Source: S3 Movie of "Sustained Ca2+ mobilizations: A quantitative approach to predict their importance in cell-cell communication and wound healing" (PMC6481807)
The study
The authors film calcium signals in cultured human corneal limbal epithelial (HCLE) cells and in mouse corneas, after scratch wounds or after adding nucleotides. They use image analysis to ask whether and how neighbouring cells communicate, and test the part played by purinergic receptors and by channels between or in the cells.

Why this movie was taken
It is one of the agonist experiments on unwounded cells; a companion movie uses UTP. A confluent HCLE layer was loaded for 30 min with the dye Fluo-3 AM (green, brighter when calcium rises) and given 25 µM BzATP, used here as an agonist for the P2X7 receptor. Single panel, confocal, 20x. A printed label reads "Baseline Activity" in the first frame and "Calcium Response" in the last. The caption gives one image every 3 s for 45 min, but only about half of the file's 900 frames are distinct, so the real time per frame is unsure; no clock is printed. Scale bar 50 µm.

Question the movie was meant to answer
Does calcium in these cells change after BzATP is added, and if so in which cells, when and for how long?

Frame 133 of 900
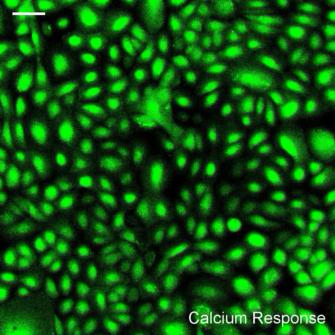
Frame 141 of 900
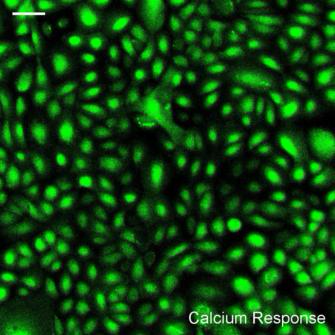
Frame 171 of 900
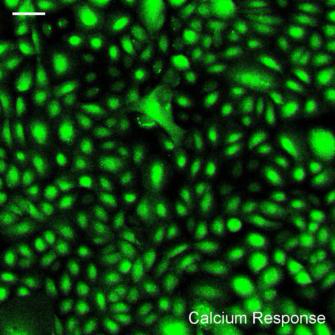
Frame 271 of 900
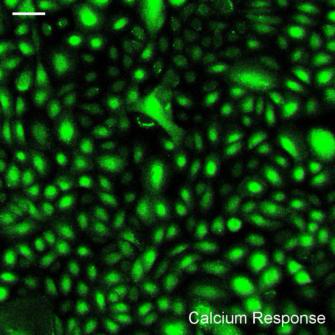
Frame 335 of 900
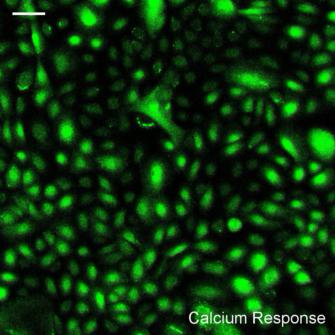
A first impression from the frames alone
Single cells pass from a held plateau to discrete pulses, each at its own time. These cells stay raised after the first peak, then switch to nearly full-height pulses separated by returns close to rest: the elongated cell is high to about 437, dark at 462, saturated at 509-514 and dark at 539; the top-edge cell is high in most samples to about 591, dark at 605-616, then bright at 668, 745, 847 and 899; the spread cell declines and then pulses from about 525. In other cells, plateau to oscillation to silence is what falling agonist drive can produce, so the sheet may be reading out UTP breakdown or receptor desensitisation, with each cell crossing the same thresholds at a different time. Mixed plateaus, pulses and silence would then be stages of one path rather than fixed cell types.

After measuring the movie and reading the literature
Cells pass from steady calcium to separate pulses
In one sheet of corneal epithelial cells given UTP once, almost every cell held its calcium high and then let go at its own time, two thirds then fired separate full-height pulses, and cells that had risen furthest in the first seconds tended to hold longer.

The reader's observation is real. The top-edge cell holds until about frame 595, falls to rest and fires four pulses; the elongated cell ripples, falls by 455 and fires only one more pulse; the spread cell declines and pulses from about 525. The movie is almost certainly the UTP experiment despite its BzATP caption: its frames say 'UTP Added', the companion says 'BzATP Added', and Fig 2B agrees.

What is missing comes first. UTP was never measured or held constant, and there is one UTP movie, so the cause is untested.

Across the sheet, 209 of 221 cells were in plateau at frame 131 and none at 821; exits spread from about 191 to 581. Nine cells re-entered plateau, none after 251. Ripple rose before exit in 125 of 130 cells, and in 102 of 105 when the window stopped 90 s before exit; it exceeded that of cells far from exit at the same time in 67 of 70. Intervals lengthened in 32 of 37 testable cells while pulse height stayed the same in 63, which bleaching cannot explain.

The path is not universal. Seventy-four of 221 cells never pulsed from rest, 79 dipped and rose again early, and pulses continue at the end though there were none at baseline. 'Stages of one path' holds for leaving the plateau; it is weaker for pulsing then silence.

Falling drive fits, and dose steps produce the same series in urothelial cells. But that paper's model also moves from plateau to bursting at constant agonist, so UTP breakdown, receptor desensitisation and internal adaptation all remain open. In the BzATP movie 0 of 210 cells held a plateau. In the wound movie only a few cells show the sequence and most do not.

One measurement looks new. Cells further risen at frame 101 held longer: 80 of 111 faster cells outlasted the median against 25 of 110 slower ones, and 76 of 129 nearly full risers were active after frame 601 against 7 of 92 others. Position explains 28% of hold-time rank, yet rho stays 0.49 after removing it. Uneven mixing and scan timing still contribute, and pulse number is barely predicted (0.29).

The paper prints the sequence in a raw kymograph and plots the falling active fraction, but the passages read say only that the response decreased. Verdict: real, partly printed, a new case of a known kind. Perfused UTP, a stable agonist or an ectonucleotidase inhibitor would separate the causes.

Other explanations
1. Slow internal adaptation at constant agonist. FOR: the urothelial model gives peak, unstable plateau, then bursting with 25 uM agonist held constant; explains the early dip and rise (79 of 221). AGAINST: does not by itself require lengthening intervals (32 of 37). Not excluded; about 0.25.
2. Fixed cell types. AGAINST: 209 of 221 were in plateau at frame 131, none at 821. FOR a stable cell difference: 74 of 221 never pulsed from rest, and 65% of longest holders but 12% of shortest were still active after frame 601. As sole cause about 0.05; as a part, likely.
3. Uneven UTP delivery sets the timing. FOR: quartic position trend explains 28% of plateau-end rank and 46% of early-rise rank; upper-centre patch (37 cells, chosen after looking) was late and let go early, 221 v 341; Moran 0.23. Raster scanning also makes frame-101 brightness depend on row. AGAINST as sole cause: rho 0.49 remains after that trend, 0.44 after subtracting neighbours. Contributes.
4. Neighbour-triggered pulses: 41% of 292 late pulses have a neighbour's pulse within 24 s v 33 +/- 3% shifted: small excess.
5. Bleaching, dye loss: AGAINST, pulse height unchanged in 63 cells. About 0.02.

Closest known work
NEAREST: PMC3730703 (opened), human urothelial cells and model. Same: plateau, plateau breaking down, oscillation on a plateau, then spiking as ATP is lowered, at different doses per cell; the model also switches at constant agonist. Differs: deliberate dose steps, three example cells, no sheet-wide timing. Left as new: the cell counts across one sheet after a single dose, and early rise against hold time.
PMC8248741 (opened), osteoblasts: P2Y2 dose sets transient, oscillatory or more sustained responses; UTP reproduces oscillations; separate doses.
PMC6409003 (opened), bovine corneal endothelium: peak number depends on ATP dose and rises with an ecto-ATPase inhibitor; no such sequence in passages read.
PMC12341962 (opened), HEK293: oscillation shape changes within one series through internal feedback.
PMC9117764 (opened for key words): no match for UTP, plateau or oscillation.

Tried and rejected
Cell size as timer: weak (0.24 with half-maximum area); an earlier 0.38 was circular because outlines came from the time average. Plateau level 0.15, local density 0.19, early dip depth 0.17: weak. First-peak duration correlates negatively with hold time (-0.36), not what a simple 'stronger cell, longer everything' idea predicts. Hold time v pulse number: none (0.08). Bleaching rejected. Strong synchrony rejected. One common order in the wound movie rejected. Ripple as mere effect of the falling edge rejected by moving the window. Ten literature searches, titles and abstracts only, gave no sheet-wide report in corneal epithelium.

